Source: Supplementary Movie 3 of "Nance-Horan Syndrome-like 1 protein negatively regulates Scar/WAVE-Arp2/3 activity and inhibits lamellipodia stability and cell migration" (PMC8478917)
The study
The authors study NHSL1 (Nance-Horan Syndrome-like 1), a little-studied protein, in cultured cells. They examine where it is found, which proteins it binds, and what it does in lamellipodia (thin, actin-driven membrane extensions) and in cell migration.

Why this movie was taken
It is part of the basic description of where NHSL1 is in living cells, here compared with Lamellipodin (Lpd), a protein the authors had earlier linked to lamellipodia and migration. B16-F1 mouse melanoma cells plated on laminin co-express both tagged proteins. The two panels are greyscale views of the same field: left, NHSL1-EGFP; right, mScarlet-Lpd (mScarlet-I tag). Brighter means more tagged protein, or a thicker part of the cell, because this is wide-field imaging. No drug or other treatment is stated. One frame every 10 s; printed clock in min:s, from 00:00 to 04:49. Scale bar 20 µm.

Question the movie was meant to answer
Where in the cell is each of the two proteins as the cell changes shape, and how do their distributions compare over time?

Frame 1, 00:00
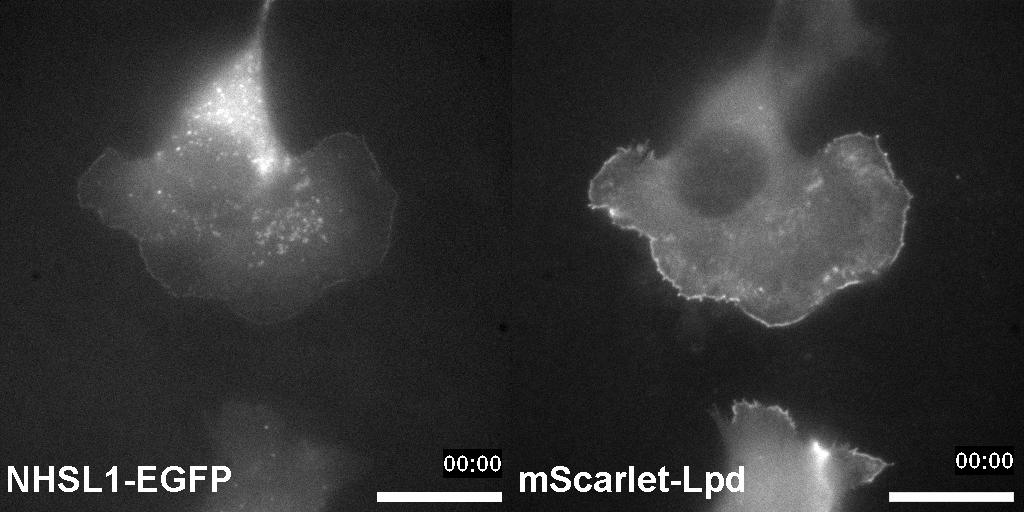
This melanoma cell crawls by polymerising actin against the membrane at its front. On laminin, B16-F1 cells spread broad, flat lamellipodia; in these sheets, earlier work shows, Rac activates the Scar/WAVE complex, which switches on Arp2/3 to build branched actin. Lamellipodin (Lpd) sits at the membrane of the advancing edge, where it binds Ena/VASP proteins, which lengthen filaments, and Scar/WAVE (PMC5031503). Lpd therefore serves as a reference for the edge machinery, and the experiment asks whether NHSL1 shares that place as the edge moves.

The central cell is already polarised, with a fan-shaped lamellipodium spread around a thicker body that tapers into a thin tail. Lpd lines nearly the whole front as a sharp rim, with small spikes in places that are probably the tips of actin bundles. NHSL1 traces the same edge as a fainter line, including the small left lobe and the lower-left front, so both proteins reach the protrusive membrane. NHSL1 also gathers in many puncta behind the lamellipodium and around the cell body, perhaps vesicles. Most have no Lpd match, but a short streak near the cell body carries both. Its brightness toward the tail partly reflects cell thickness. The neighbouring cell has a clear Lpd rim but little NHSL1, probably because it expresses less. One frame cannot show which edges are advancing.

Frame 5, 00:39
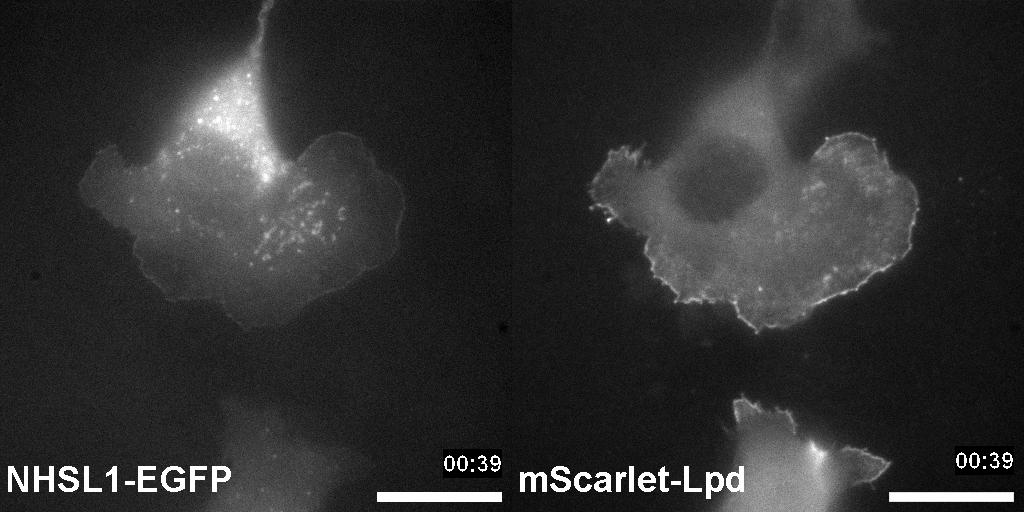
The front is now visibly advancing, but unevenly. The right-hand lobe of the lamellipodium pushes out by about 1.5 µm in 39 s, presumably by actin polymerising against its membrane. Lpd stays as a rim on that moving edge and faint NHSL1 travels with it, so both proteins keep up with protruding membrane rather than marking a fixed place.

The lower lobe of the front sharpens from a smooth arc into a point, while its right flank fills in and straightens. Between the small left lobe and the main front, the edge loses its Lpd rim and draws in slightly, leaving a bright Lpd spot at its tip. The NHSL1 line disappears from this stretch over the same frames, so both proteins leave where protrusion has probably stalled. Around the left lobe itself both lines weaken by 00:29–00:39, to less than half their starting contrast, before the lobe has clearly withdrawn.

The NHSL1 puncta behind the right lobe rearrange and spread outward, as mobile vesicles might.

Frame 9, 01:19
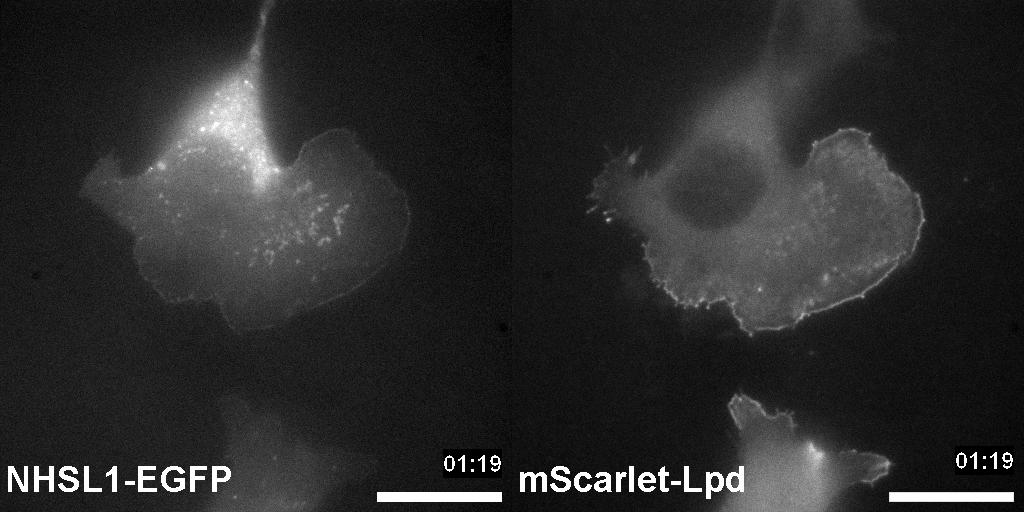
The cell is now polarising its protrusion: it gives up the small left lobe while the right side of the lamellipodium keeps advancing. On the left lobe, Lpd's continuous rim breaks up between about 00:59 and 01:19 and the membrane draws in between thin spikes, leaving bright Lpd spots at some tips. Because the outermost spots barely move while the sheet withdraws, these are probably retraction fibres or actin bundles still anchored to laminin. Branched actin assembly has probably fallen there, letting membrane tension and contraction win.

NHSL1 leaves this lobe's edge too: its line is no longer detectable by 00:49, slightly before Lpd's rim breaks, although its weaker signal would drop from view sooner. NHSL1 is also missing from the Lpd-bright tips, which now lie outside the NHSL1-filled sheet, so only Lpd remains on the anchored structures.

The right lobe's point gains roughly another 1 µm, with a smooth Lpd rim and faint NHSL1 still on its edge, while the flank above it draws in by just under 1 µm. The lower-left front becomes more finely spiked without much net advance. NHSL1 puncta shift about 2 µm toward the right lobe; most still lack an Lpd partner, but from 01:09 NHSL1 brightens on a fixed Lpd spot behind the lower flank.

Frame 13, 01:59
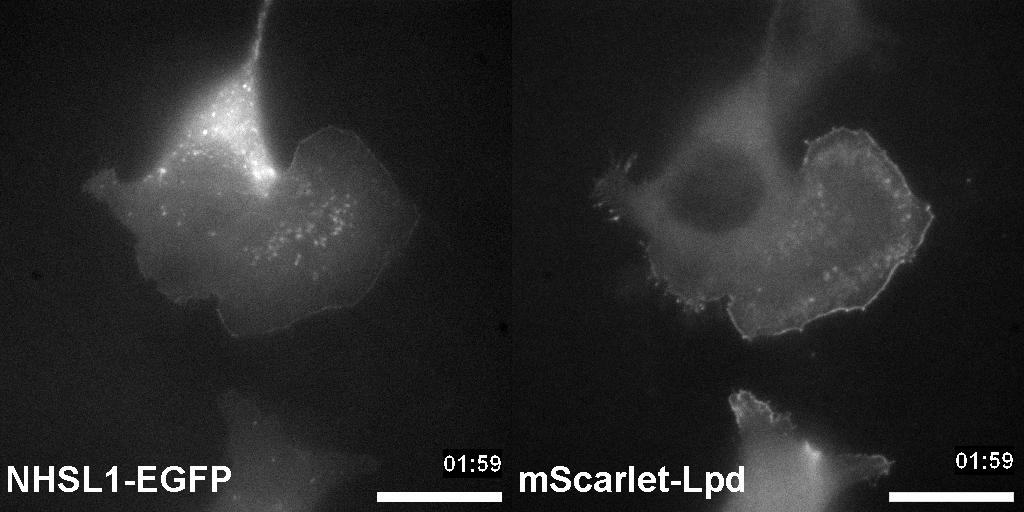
The cell now concentrates protrusion in the right lobe: its lower flank advances 1.5–2 µm and its point just over 1 µm, while the upper flank fills in and straightens. Lpd keeps a nearly continuous rim along these edges and NHSL1 follows as a faint line, so shared edge localisation holds through continued protrusion.

Lpd also becomes more conspicuous in a band of spots just behind the advancing rim. One bright pair, present since the start, stays almost fixed relative to the substrate while the edge moves on, and NHSL1 now sits on the same two spots. This would suit young integrin adhesions forming at the base of the lamellipodium; endocytic sites are also possible, since Lpd supports clathrin-mediated uptake of the EGF receptor in other cells (PMC3801443), and no marker here separates them. The rest of the Lpd band has no NHSL1 counterpart, and most NHSL1 puncta stay deeper in the cell.

The lower-left front now follows the left lobe: its Lpd rim fades into separate spots as the sheet draws in slightly, probably leaving anchored spike tips behind. The NHSL1 line there fades over the same frames, to a trace by 01:59.

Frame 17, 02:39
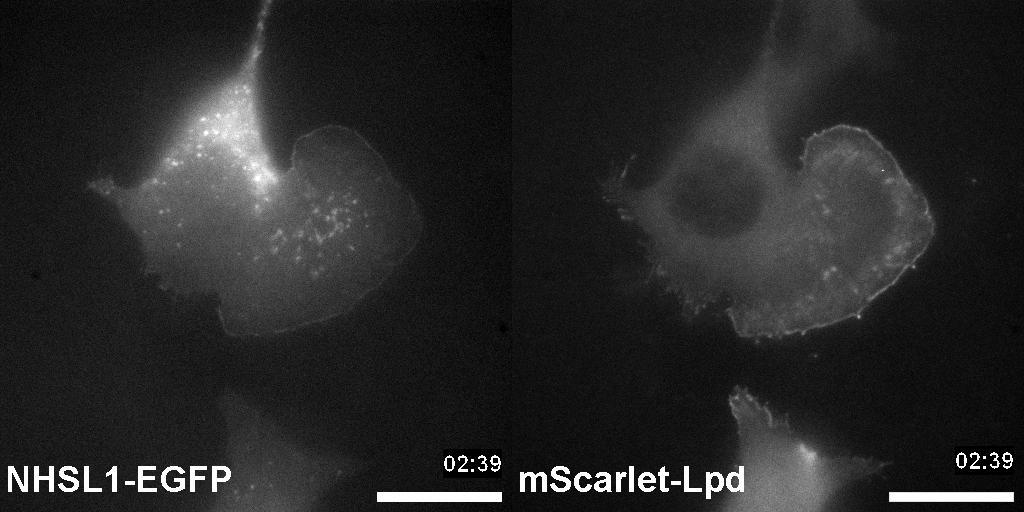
The cell now widens its front rather than driving one point forward. The right lobe's point creeps out until 02:19, then falls back by nearly 1 µm within 10 s and blunts into a curve, while the lower flank beside it advances 1–1.5 µm and turns from wavy to convex, as expected if actin assembly is spread along the edge. Lpd lines this flank, with brighter beads probably at microspike tips; NHSL1 follows it faintly. At the front's lower corner, Lpd thins by 02:39 and advance stalls, but the sheet does not yet withdraw and NHSL1 still draws a thin line around the corner.

The left side keeps retracting into a spiky margin, with the left lobe reduced to a stub that still holds NHSL1 inside but not as a rim. Along the lower-left margin the NHSL1 line is lost from 02:09 and the sheet draws in by about 1 µm, leaving Lpd spots ahead of it. The neighbour's side protrusion loses its Lpd rim by about 02:09–02:19 and then narrows, again linking rim loss to withdrawal without showing which is the cause.

The paired Lpd spots still hold their place, supporting substrate anchorage. NHSL1 on the same two spots has brightened further, most at about 02:19–02:29, so it accumulates at sites Lpd already occupied. Most other puncta remain separate.

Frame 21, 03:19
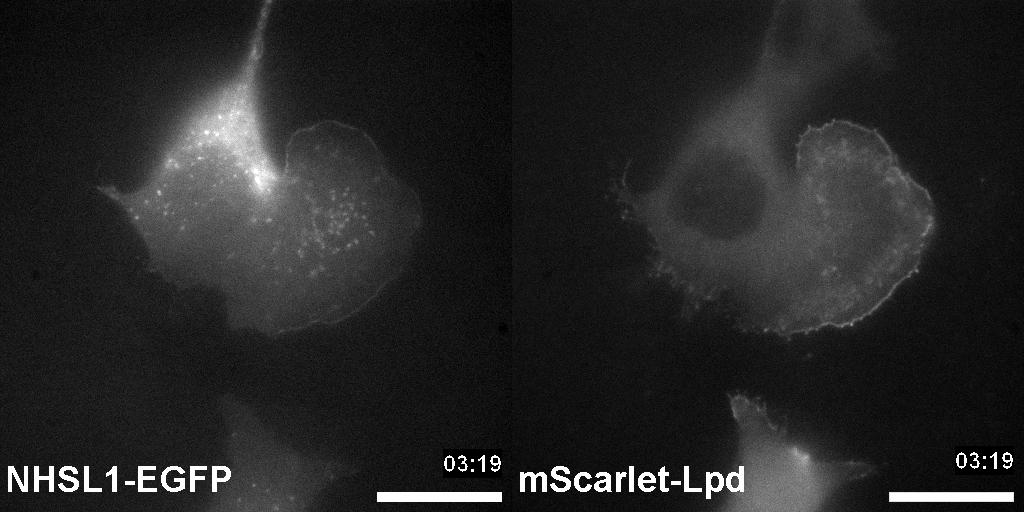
The lower flank of the right lobe stops advancing, draws in briefly by about 1 µm, then resumes pushing, so protrusion here is intermittent. By 02:49–02:59 its smooth edge notches inward and the Lpd rim thins and breaks up; by 03:09 a continuous rim has reformed as the membrane fills the notch. Branched actin assembly probably faltered and restarted, or the edge briefly lifted as a small ruffle. NHSL1 is lost from the notch as well and faintly lines the recovered edge.

The front's lower corner does not recover. Lpd breaks into spots there by 02:59, and the NHSL1 line, still partly visible at 02:49, is gone at the same time. The sheet nevertheless holds its place until about 03:09 and draws in by roughly 1 µm only by 03:19, so here loss of both edge proteins comes before withdrawal. At the other end, the upper part of the lobe swells outward by somewhat less than 1 µm with both proteins on its edge, while a shallow notch separates it from the stalled right tip.

The paired Lpd spots and the band behind the rim dim while the rim stays bright, suggesting local turnover, although slight focus drift could contribute. NHSL1 stays on both paired spots, and its deeper puncta persist.

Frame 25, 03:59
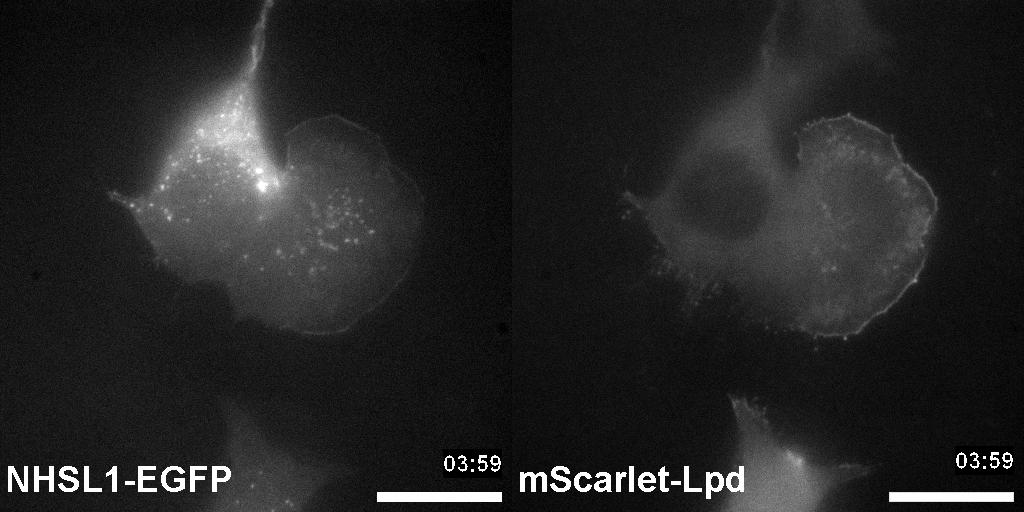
The cell keeps turning its protrusion toward the right lobe. Its upper edge moves out by about 1 µm and the flank below fills and straightens, erasing most of the shallow notch, while the right tip barely gains. The lower flank also resumes a net advance of about 1 µm; a bright Lpd bead there is carried outward with the membrane, as expected for a growing microspike tip. Lpd remains sharp on these edges, with NHSL1 faintly alongside.

The former lower corner, which had already lost both edge proteins, now collapses inward by about 3 µm. The Lpd rim shortens by several micrometres at that end, mostly by 03:39, leaving scattered spots, and the NHSL1 line shortens with it. The left stub withdraws about 2 µm. Both proteins are therefore confined to a smaller arc of front, probably where branched assembly persists.

NHSL1 near the cleft tightens into a few bright spots without an obvious Lpd counterpart, perhaps clustering vesicles, though a focus shift could sharpen them. Of the paired spots, the one farther from the lobe's tip loses Lpd faster than its neighbour only about 2 µm away, and faster than the cell's Lpd as a whole. Bleaching or defocus should affect both alike, so this is better evidence for local turnover. NHSL1 is still on both spots.

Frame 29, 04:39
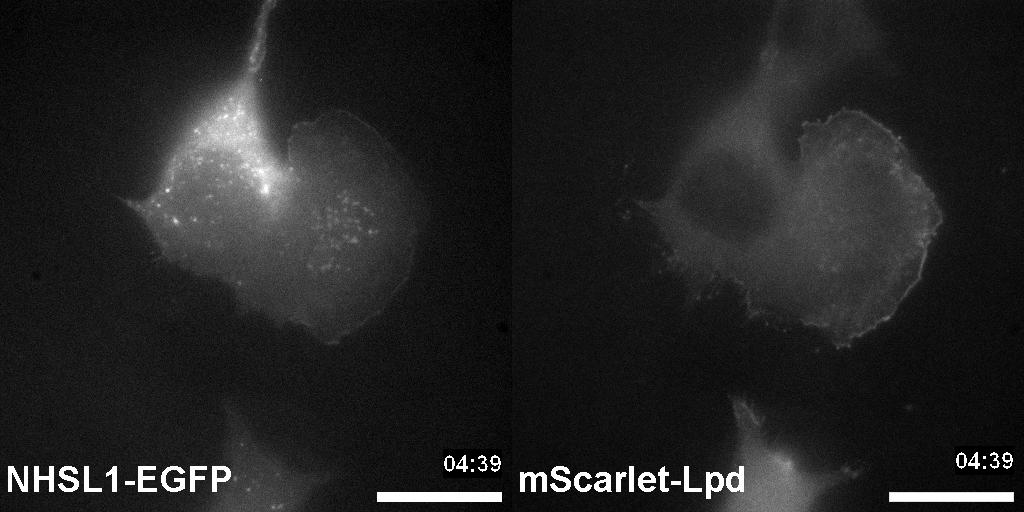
The right lobe keeps pushing in places, but part of its front gives way. The flank between the upper edge and the right tip advances by about 1.4 µm up to 04:29 behind a smooth Lpd rim; by 04:39 it has dropped back by roughly 1.5 µm, and there the Lpd rim is broken into beads and the NHSL1 line is lost. So rim loss and withdrawal coincide at this sampling. A collapse this fast, within 10 s, suggests that the thin sheet snapped back or folded up as a ruffle rather than slowly disassembled. The upper edge beside it holds its position with a thinner, more beaded Lpd rim and faint NHSL1. A new lower corner advances almost 2 µm and sharpens into a blunt point lined by both proteins, while the right tip gains less than 1 µm.

The left stub withdraws about another 1 µm, leaving isolated Lpd spots nearly stationary outside the cell body and still without NHSL1. This strengthens the case for anchored retraction fibres. A short Lpd line reappears along the lower-left margin beside the former notch, perhaps renewed local assembly, with little net advance.

NHSL1 puncta persist behind the right lobe in similar number but look dimmer, which bleaching or defocus could explain; the bright spot at the cleft remains. The fading member of the paired Lpd spots is now lost from view, while its neighbour keeps both proteins.

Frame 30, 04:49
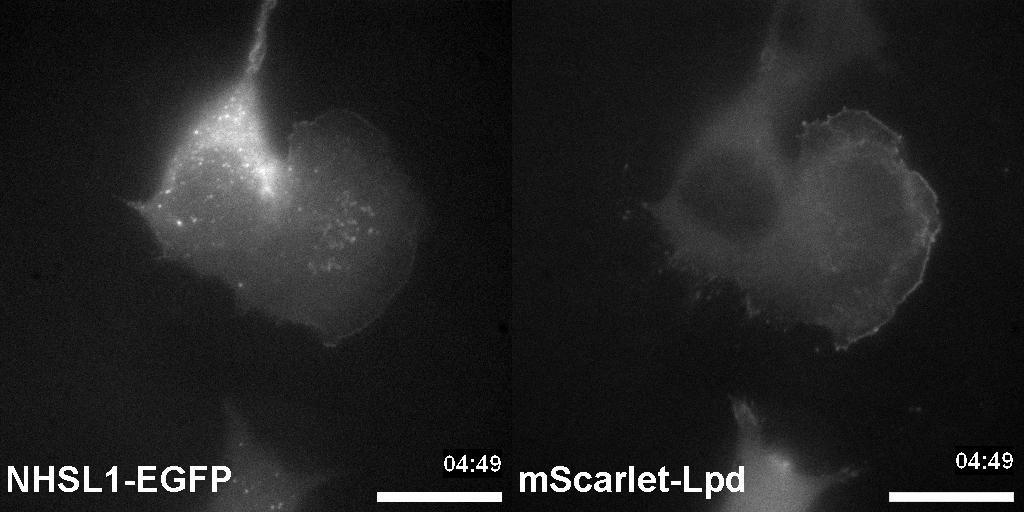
The cell stays polarised toward the right lobe, and its collapsed flank is already rebuilding an edge: a smooth Lpd rim has re-formed on the drawn-in membrane between the upper edge and the right tip within 10 s, with no NHSL1 line detectable yet. The rim still breaks at an inward step beside the upper edge, and the tip itself slips back by a fraction of a micrometre, so neighbouring stretches of lamellipodium probably push semi-independently. The lower corner gains at most a fraction of a micrometre, with Lpd and faint NHSL1 still on its edge.

At the lower-left margin, the short Lpd line noted at 04:39 breaks into separate streaks. Any renewed assembly there was therefore brief, or the line was partly a focus effect. The isolated Lpd spots beyond the left stub hold their place.

NHSL1 puncta behind the right lobe shift relative to one another within 10 s, consistent with mobile vesicles, while the bright cleft spot becomes more diffuse, possibly through defocus.

Over the movie, both proteins mark protruding edges, Lpd far more strongly, and both leave edges that withdraw. NHSL1 also occupies a punctate pool of which only a minority carries Lpd. Co-localisation does not show that they interact or what NHSL1 does.

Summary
The melanoma cell moves by assembling actin against the membrane at its front. In earlier work, Rac, Scar/WAVE and Arp2/3 drive this, with Lpd at the edge. At 00:00 Lpd rims almost the whole fan-shaped front, and NHSL1 faintly traces the same edge. The cell then concentrates protrusion on one side. By 01:19 the left lobe has lost both proteins from its edge and begins to withdraw between anchored spikes, while the right lobe advances with both on its edge. The lower-left front follows from about 01:59. The lower flank of the right lobe falters near 02:49–02:59 and recovers by 03:09; the lower corner loses both proteins by 02:59 and collapses from 03:19. By 03:59 the continuous rim is confined mainly to the right lobe. Between 04:29 and 04:39 the flank above the right tip drops back by about 1.5 µm and loses its rim, then starts a new Lpd rim by 04:49. Overall the lower flank of the right lobe gains about 8 µm, its tip about 5 µm and its upper edge about 4 µm, while the left lobe withdraws about 8 µm. The spread area stays within a few per cent, so gain on one side is matched by loss on the other. Throughout, NHSL1 also occupies puncta in the cell interior, which rearrange between frames. Actin was not imaged, so its role here is inferred.

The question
The movie answers most of the question. Both proteins sit at the edge of protruding lamellipodia and travel with it, best seen along the right lobe at 00:00, 01:19, 02:39 and 03:59. Both leave edges that withdraw: on the left lobe NHSL1's line is undetectable by 00:49 and Lpd's rim breaks up by 01:19, and on the lower-left front both fade around 01:59. NHSL1's fainter signal would vanish sooner, so their order is uncertain. The distributions differ in three ways. Lpd is far stronger at the rim and also forms beads and a band of spots behind it. Lpd alone stays on the tips left behind by retraction. NHSL1 has many interior puncta, of which roughly 4–23% coincide with an Lpd spot, more than the 1–3% expected by chance; a streak near the cell body and one fixed pair of spots are the clearest cases. In another movie of this study, NHSL1 forms the edge line and puncta where a freely diffusing red protein shows neither, so the line is not simply cell thickness. One well-labelled cell, wide-field blur and bleaching limit the comparison, and shared location does not show binding or function.

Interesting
First, the main group of NHSL1 puncta shifts about 6–7 µm toward the dominant lobe (compare 00:00 with 04:49). Vesicles carrying NHSL1 might follow or support the new front. The shift is fairly clear, but their identity and role are guesses. Co-imaging endosomal markers, tracking puncta and depolymerising microtubules would test this.

Second, Lpd spots stay almost stationary outside the withdrawing left lobe (01:19–04:49), with little or no NHSL1 on them. Lpd may remain on anchored retraction fibres that NHSL1 leaves. I am fairly confident of anchorage and of the difference between the proteins, less so of the structure. Co-imaging actin, a membrane marker and paxillin would distinguish fibres, adhesions and shed membrane.

Third, a nearly fixed pair of Lpd spots behind the lower flank gains NHSL1 from about 01:09, most strongly near 02:29; one of the two later disappears while its neighbour persists. NHSL1 may join a structure that Lpd already marks, such as a young adhesion or an endocytic site. The shared position is clear, but it is one pair and its nature is unknown. TIRF imaging with paxillin, clathrin and endophilin markers would test this.

